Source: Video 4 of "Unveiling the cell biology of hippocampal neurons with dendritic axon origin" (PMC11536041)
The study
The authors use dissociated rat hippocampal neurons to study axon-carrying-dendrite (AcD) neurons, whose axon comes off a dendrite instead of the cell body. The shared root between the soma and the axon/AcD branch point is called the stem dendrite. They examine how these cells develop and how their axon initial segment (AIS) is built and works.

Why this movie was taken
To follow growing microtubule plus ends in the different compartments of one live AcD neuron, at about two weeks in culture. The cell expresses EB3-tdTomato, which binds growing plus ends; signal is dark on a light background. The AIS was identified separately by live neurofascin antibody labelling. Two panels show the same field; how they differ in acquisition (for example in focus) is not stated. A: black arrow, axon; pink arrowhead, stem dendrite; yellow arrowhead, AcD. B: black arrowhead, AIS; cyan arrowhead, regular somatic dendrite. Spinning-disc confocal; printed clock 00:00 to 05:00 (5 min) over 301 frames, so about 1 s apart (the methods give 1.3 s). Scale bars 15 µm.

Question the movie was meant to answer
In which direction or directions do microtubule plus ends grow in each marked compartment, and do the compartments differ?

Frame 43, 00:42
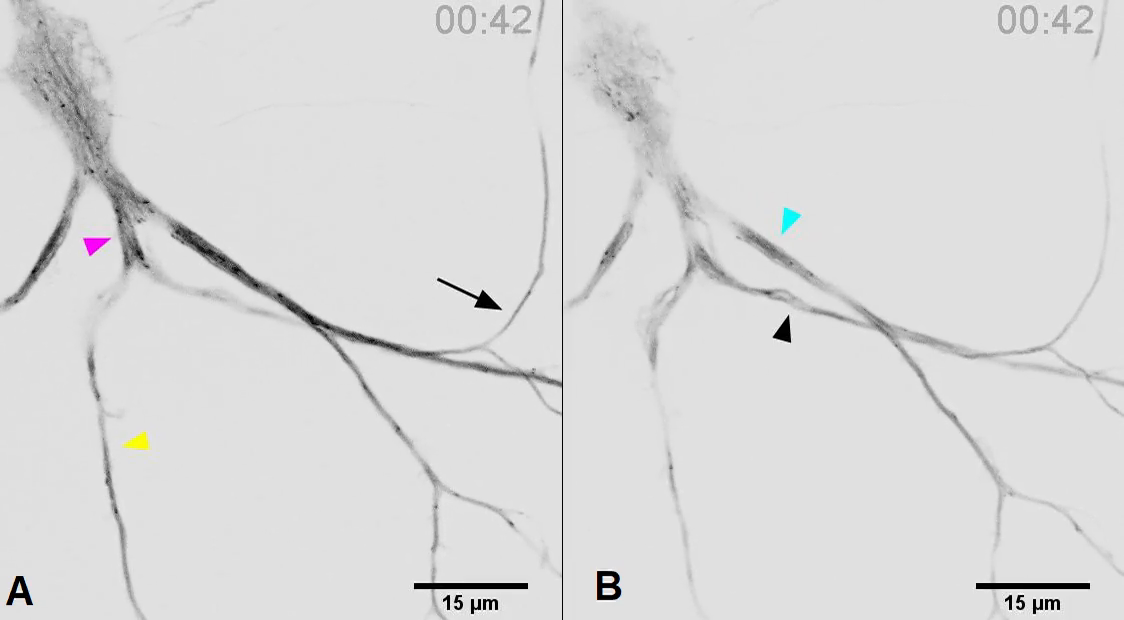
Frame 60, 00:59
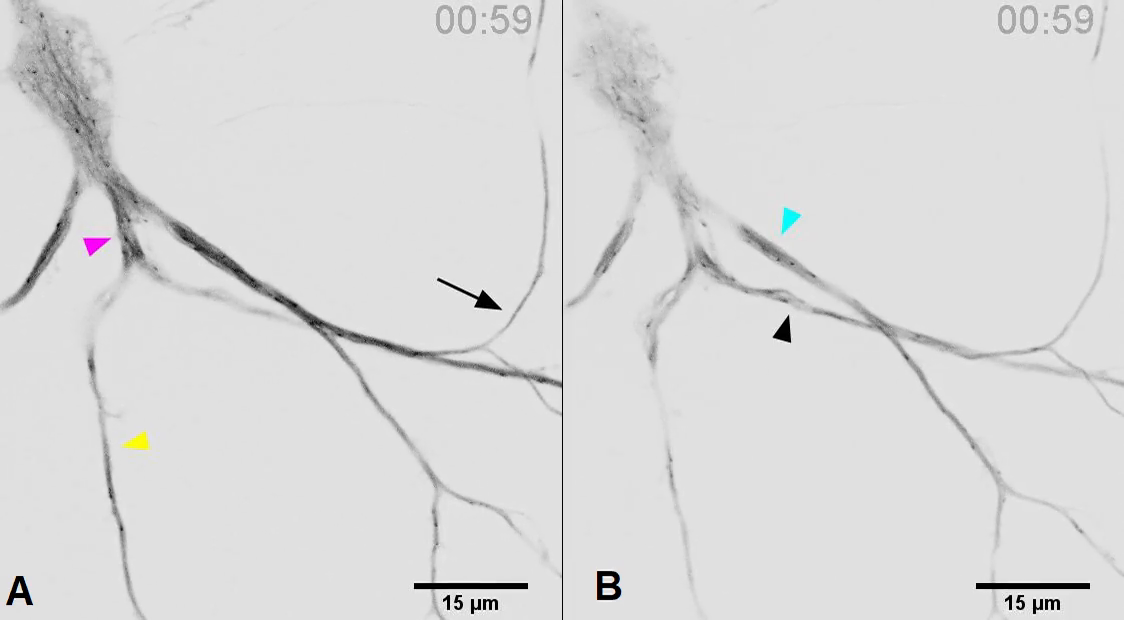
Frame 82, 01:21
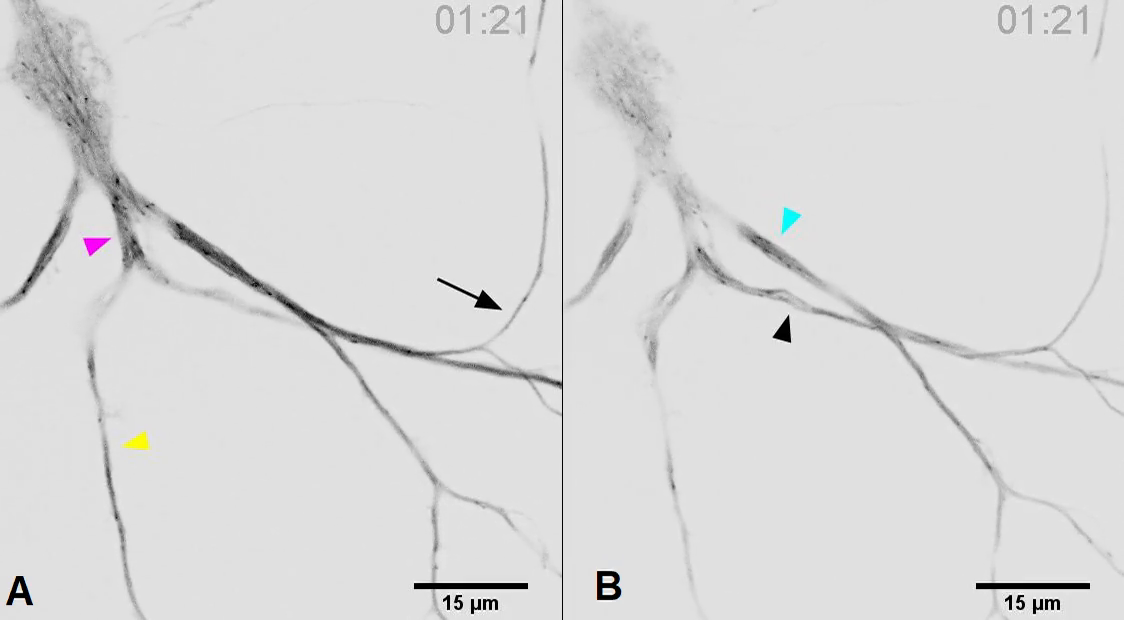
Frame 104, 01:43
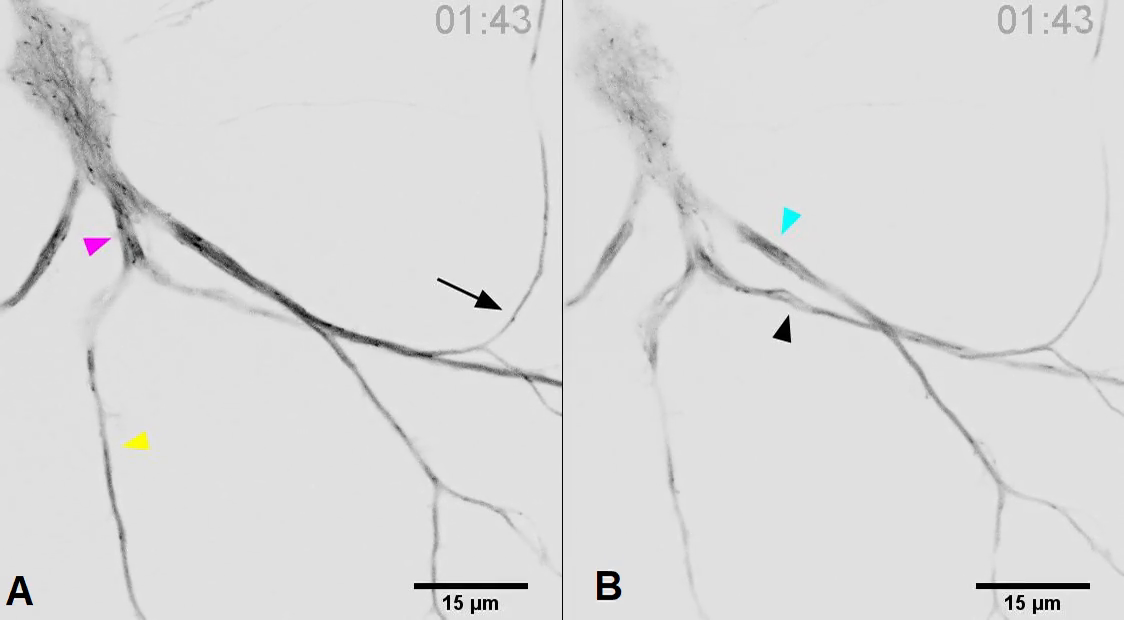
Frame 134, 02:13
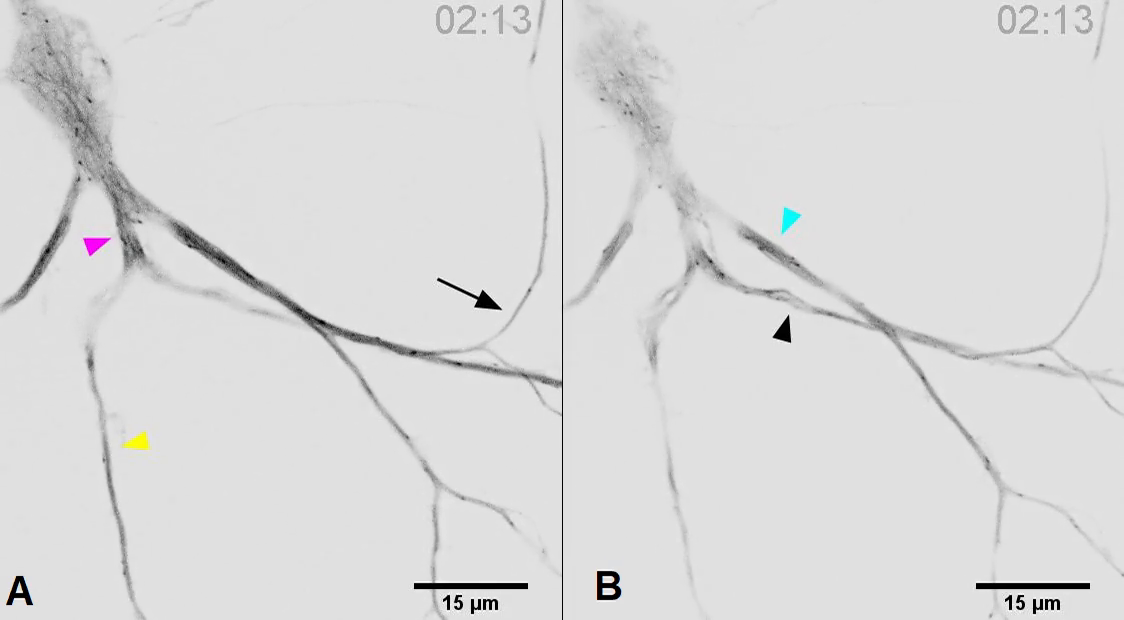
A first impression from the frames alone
Ends growing inward along the AcD base are not seen to continue through the stem to the soma. Seen: microtubule plus ends grow from the AcD toward the fork at 00:34-01:10, 01:16-01:44 and 02:36-02:57, but no followed comet passes from the AcD through the stem. The stem gave 28 outward runs and 1 inward run, and that inward run entered from the web, not the AcD. Established: axons are almost uniformly plus-end-out, and mammalian dendrites are mixed. Inference: the fork may be a polarity boundary, where inward-growing ends lose their caps or minus-end-out microtubules are excluded. If so, axon-like order would begin in a shared root, upstream of the AIS. Caution: the inward minority is small everywhere. The AcD tally (26 outward, 5 inward) and the stem tally alone do not separate firmly, and the runs are not independent. The AcD base is also faint in A, so an end could be lost by leaving focus.

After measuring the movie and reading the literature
Inward microtubule tips reach the fork, then vanish
In one neuron, four microtubule tips growing inward along the axon-carrying dendrite reached the fork; one clearly and one marginally entered the shared root before being lost, too few to say whether anything at the fork stops them.

Tests first. The claim needs 3D imaging through the fork, many AcD cells and the polarity of stable microtubules. None can be run here: there is one AcD EB3 movie, and the Methods use z-stacks only to identify the cell. What follows describes one cell.

The polarity pattern is real and published. My tracker gave 42 outward and 3 inward runs in the stem in panel A, 28 and 0 in B, 27 and 5 in the AcD, and 62 and 17 in a regular dendrite. The paper reports nearly 90% outward in the stem against a bidirectional AcD, and plots it. The AcD-stem difference within panel A is weak (p=0.12).

The added claim concerns inward AcD ends at the fork. Four reach it. One enters the stem clearly (A, frames 0-58, about 2 µm beyond the crotch). One enters marginally (B, 155-179, about 1 µm, depending on where the fork is drawn). Two end at the fork (B 35-70, and a brief one near B 134-146). None was followed to the soma. So the first reader was right that none passes through, but an absolute stop at the fork does not fit the clear entry.

Two checks bear on what this means. First, the panels share a printed clock but not the same moments: comet correlation is 0.004 at lag zero, against 0.42 for A versus its defocused copy, and at most 0.024 at other lags. The AcD base is clear in B and the stem in A, so a comet cannot be handed from one panel to the other.

Second, and against my first reading, I added synthetic inward comets. All 24 were tracked at least 15 px into the stem, and they stay visible by eye in A's kymograph; only 3 of 24 were tracked right through. So my earlier argument that 0 of 79 outward runs span the stem mostly reflects broken tracks. Crowding alone would not hide an in-focus inward comet; the losses are true ends of growth or departures from focus. These two I cannot separate.

In the other direction, a separate inward comet grows from y 239 to y 210 within the same stem, so the stem does not exclude inward growth.

Commitment: ordinary ends of growth plus focus loss in a root already known to be outward-dominated, about 70%; a leaky failure zone at the stem base about 15%; an absolute fork barrier about 5%. Kinesin-2 exclusion of plus ends at fly dendrite entry (PMC7394546) is the nearest mechanism, untested here. What is left beyond the paper is four comet fates.

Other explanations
1. The fork itself as an absolute barrier. For: 2 of 4 comets end at it. Against: 1 clear and 1 marginal entry. About 5%.
2. A leaky zone at the fork and stem base where inward ends tend to fail. For: 0 of 4 go beyond about 2 µm; crowding does not explain the loss. Against: n=4 in one cell, focus not controlled, and another inward comet runs from y 239 to 210 in the same stem. About 15%.
3. Few minus-end-out microtubules in the stem (published), with nothing special at the fork. Compatible with the best explanation. Tests: AcD vs stem in A 5/27 vs 2/42, p=0.12; stem pooled over both recordings 5/27 vs 2/70, p=0.03; regular dendrite vs stem in A 17/62 vs 2/42, p=0.017; the reader's tally 5/26 vs 1/28, p=0.20. Runs are not independent and there is one cell.
4. Crossings are a tracking or display artefact. Against: raw crops and kymographs show the lines. About 5% for the clear entry; the B entry depends on where the fork is drawn.

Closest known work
Nearest: PMC11536041 (source paper, opened): same cell, same outward-dominated stem and bidirectional AcD. Left as new: only the fate of 4 inward comets at the fork.
PMC7394546 (opened at passages): in Drosophila da neurons plus ends from the soma do not readily enter dendrites, through Kinesin-2; it cites Kinesin-2/Apc resolving collisions at branch points. Similar idea of local exclusion; different organism and direction, with a tested mechanism.
PMC12718633 (opened at passages): cultured rat hippocampal neurites can be almost uniformly plus-end-out before axon specification; not AcD forks.
Abstract openings only: PMC5940173, PMC5397401, PMC5746200, PMC6050278.

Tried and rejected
Following B comets into A: rejected, not time-matched at any tested lag. Using '0 of 79 outward runs span the stem' as proof that non-passage means nothing: dropped after the injection test, since the tracker fragments true passages (3 of 24 whole) and outward lines span most of the stem by eye. Crowding as the cause of loss: weakened by the same test. The AcD-versus-stem difference as proof of a boundary: p=0.12 in panel A. Assigning the second inward stem comet to AcD or web: hidden by outward traffic. Video 5 as a fork control: no fork.

